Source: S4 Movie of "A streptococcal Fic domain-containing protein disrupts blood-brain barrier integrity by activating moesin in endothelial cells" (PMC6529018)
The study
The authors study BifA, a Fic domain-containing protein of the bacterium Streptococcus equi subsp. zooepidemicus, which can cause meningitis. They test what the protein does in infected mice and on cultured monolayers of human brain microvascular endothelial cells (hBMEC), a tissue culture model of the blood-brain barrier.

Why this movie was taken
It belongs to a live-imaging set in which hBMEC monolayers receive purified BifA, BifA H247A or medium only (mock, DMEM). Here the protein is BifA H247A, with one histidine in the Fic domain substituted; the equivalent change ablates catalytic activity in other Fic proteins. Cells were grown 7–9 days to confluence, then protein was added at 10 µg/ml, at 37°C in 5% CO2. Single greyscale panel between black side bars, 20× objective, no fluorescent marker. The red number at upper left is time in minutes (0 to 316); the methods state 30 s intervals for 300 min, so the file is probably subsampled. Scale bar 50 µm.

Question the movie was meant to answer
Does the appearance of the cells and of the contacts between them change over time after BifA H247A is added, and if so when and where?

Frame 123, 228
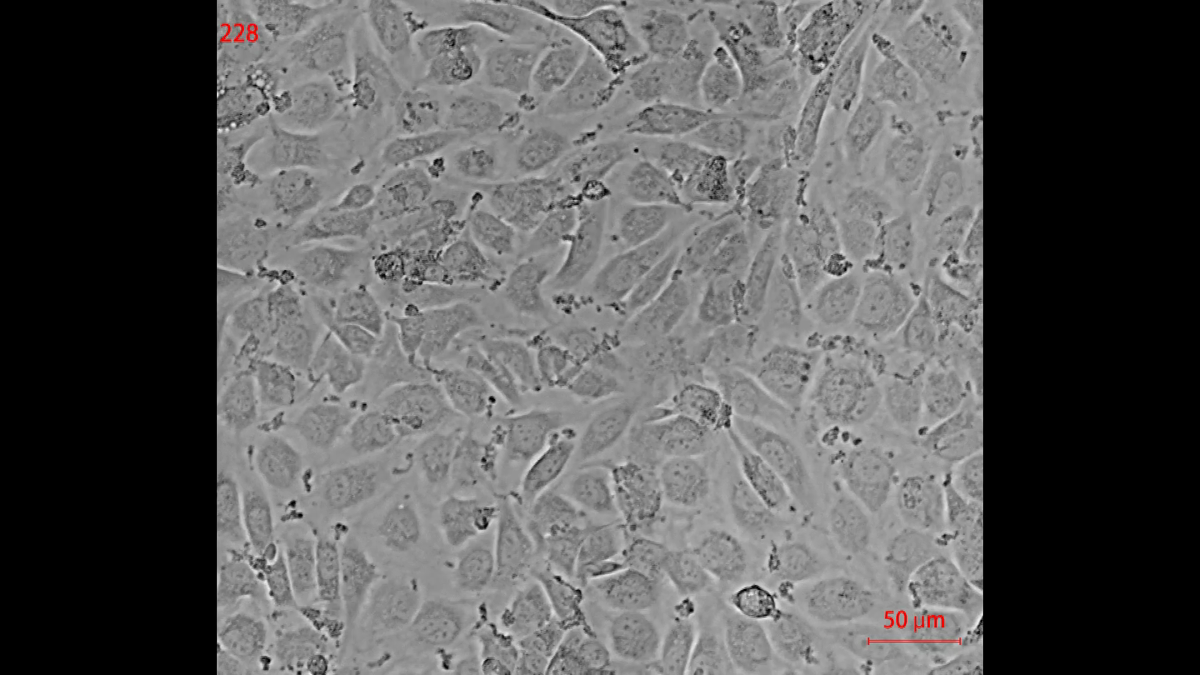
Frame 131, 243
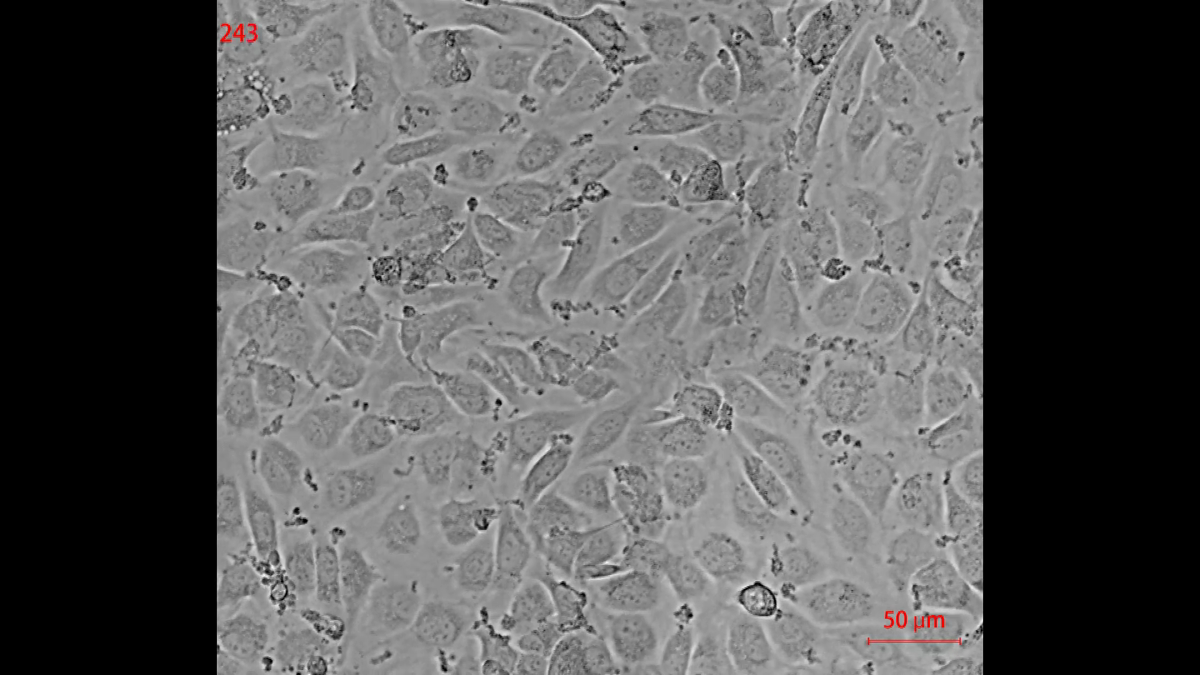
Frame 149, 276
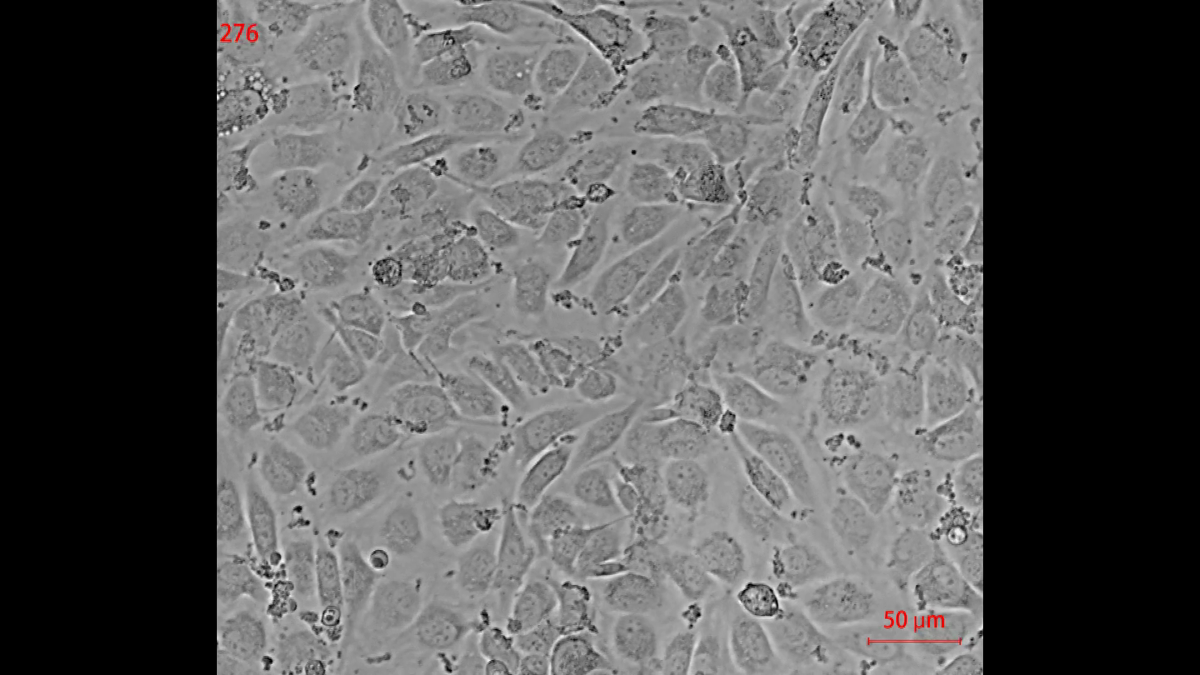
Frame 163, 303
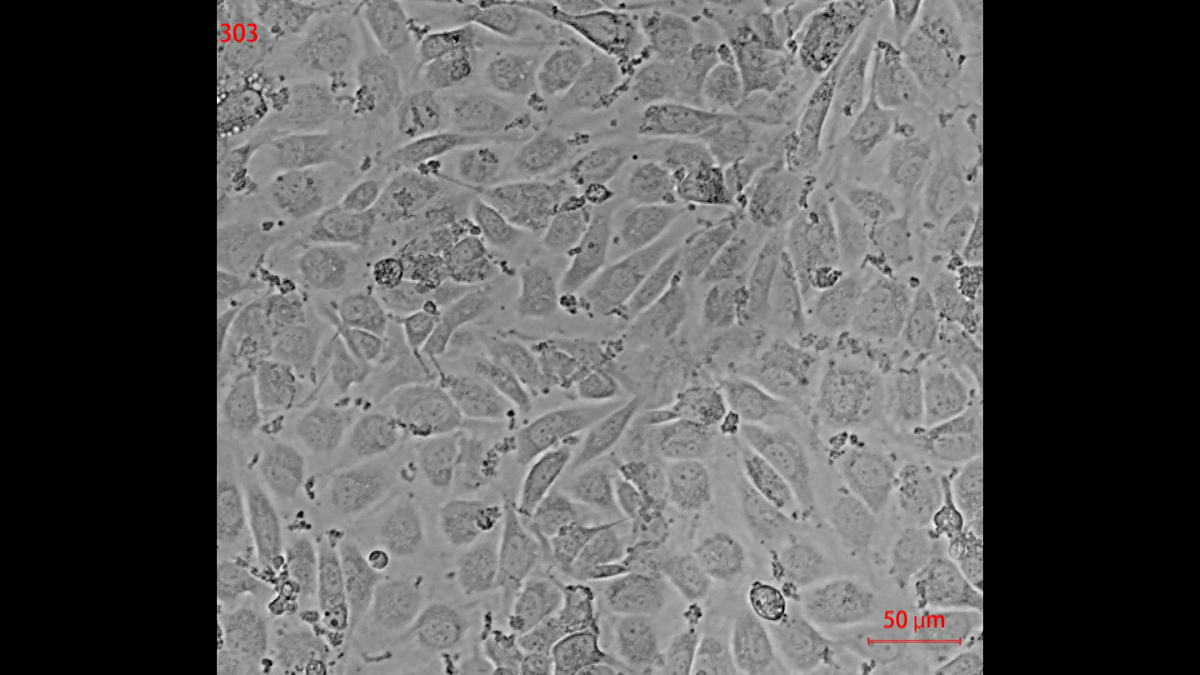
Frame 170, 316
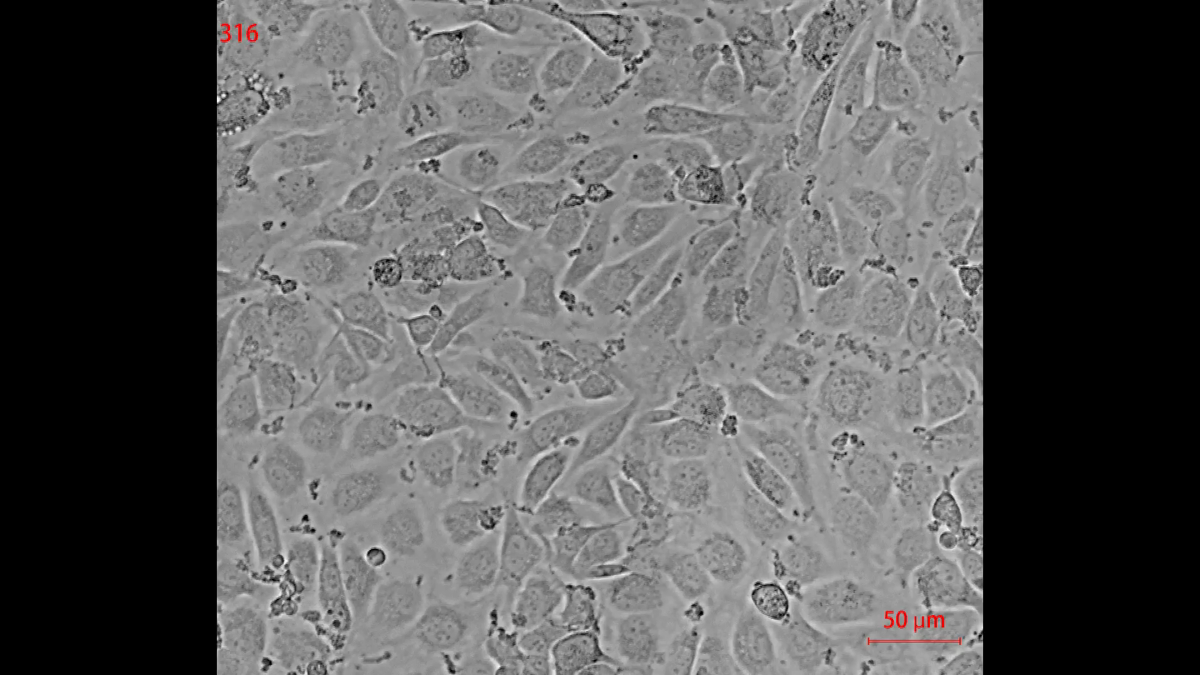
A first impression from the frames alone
A possible slow cell loss without the abrupt bleb cluster, not counted among the four probable deaths. Seen: until about 228 min this cell is a compact, granular block with a dark-speckled outline. Around 243 min a bright slit appears along its upper side and its lower end turns into small round bodies. By about 269-276 min the body has no clear outline, and by 316 min dark clumps, small vesicles and a small oval profile remain. The other probable deaths took a few minutes, whereas this takes tens of minutes. Inference: it could be slow piecemeal shedding, gradual uptake by neighbours, a cell thinning under a contracting debris layer, or debris moving off a surviving flat cell. If it is a death, the count is too low and a second kinetic mode exists, so deaths scored only by blebbing would be undercounted in every treatment.

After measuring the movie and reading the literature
A speckled cell fades without clearly dying
In a sheet of brain blood-vessel cells, one debris-covered cell slowly loses its outline over more than two hours while dark specks gather into clumps and another shape appears beside it, but whether it died cannot be read from this movie.

The test that decides this finding did not succeed. It needs a nucleus followed to 316 min or a death marker. The movie has no marker, and averaging seven frames at a time gave no traceable nucleus in the late granular stage. So this is one cell in one field whose fate cannot be told.

What is seen is real. In S4, and in S3 which shows the same field closer, a debris-edged granular block loses its outline. A bright slit opens, a smooth oval appears at about 237-247 min, and two bead clumps, the oval and a faint ring remain at the end. Drift, splices and repeated frames do not explain it.

The timing needs correcting. Dark cover over the body falls from 19.9% in the first ten frames to 8.0% by frames 91-100 and about 4% by 131-150, while the upper clump grows to about 29%. The left margin retreats about 10 um over roughly 130 min. Two measurements cut against pure redistribution: the body window rises again to 12.3% as clumps cross it, and total dark area drops from 101-107 to 77 um2.

The change is gradual. Its largest five-frame difference is 13 grey levels, partly shared with a quiet neighbour, against 23-36 for three bleb-type losses in the mock movies. No rounding, bleb burst or bright corpse is seen. That excludes the fast kind of death, not a slow one.

My leading reading is debris swept into clumps over a cell that flattens or slides under neighbours (about 45%). Overlapping cells separating, with the oval being a neighbour's process, and slow loss or uptake are each about 25%. Internal lines at the start and a long process ending at the oval support overlap.

Repeats: 0 clear cases in four independent movies. The search of the ten darkest windows in each was weak, since it did not pick out the target itself. One mock S5 cell looked alike, but a neighbour's blebbing confuses its late frames. A second kinetic mode, or undercounting in every treatment, is therefore unsupported, and no effect of H247A was tested.

The paper does not report this cell; it describes no detectable change over three hours and Fig 3B stops at 180 min. The nearest known work I opened, PMC12528690, describes retracting apoptotic cells leaving vesicles. Beyond that and the review PMC7349681, what remains is one unexplained fading cell. A side result: the cell at the bottom of S4, frames 43-76, is dividing and should not be scored as dying.

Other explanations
1. Slow loss of the cell or uptake by neighbours, about 25%. For: outline lost, no traceable nucleus, round beads, some dark area gone. Against: no rounding, bleb burst or refractile corpse, no marked start point. Needs nuclear dye and death markers, which cannot be run here.
2. The block was several overlapping cells and the oval is a neighbour's process or thin cell uncovered as they separated, about 25%. For: internal dividing lines at frames 1-12; a long dark process from the lower-left cell ends at the oval's lower tip. Against: the join is not resolved.
3. Focus drift or compression, about 5%. For: part of the frame 141-146 change is field-wide. Against: neighbours stay sharp and keep nucleoli, and S3 and S4 agree.

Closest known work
PMC12528690 (opened, passages) is nearest: apoptotic adherent cells, including HUVEC, retract and leave membrane that rounds into roughly 2 um vesicles over tens of minutes. Same: retraction, small round bodies, slow tempo. Different: those cells round, bleb and expose phosphatidylserine; none is shown here.
PMC7349681 (opened, passages): review of extrusion and of corpse uptake by neighbours, including endothelia. Same: possible removal from a closed layer. Different: no expelled or engulfed cell is seen here.
PMC12571905 and PMC7619646 (not opened, abstract openings only): live extrusion of crowded epithelial cells.
Left as new: only one unlabelled, unexplained fading cell in this cell type; no new process is shown.

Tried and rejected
Nucleus tracking with 7-frame averages: inconclusive. Search of darkest windows: no clear repeat, but it missed the target, so weak (first attempts failed on memory). Mock S5 look-alike, first taken as support: downgraded, because a neighbour's bleb-type loss begins beside it by frame 140 and its outline is obscured only then. Hidden abrupt death between frames 127 and 143: changes gradual except the oval clearing in about five frames. Oval or lower ring as the target's nucleus: no convincing nucleoli. Fixed-window texture as cell loss: rejected. The bottom-centre rounding cell in S4 at frames 43-76 is a division with two daughters, not a death. First drift script failed and was rerun.

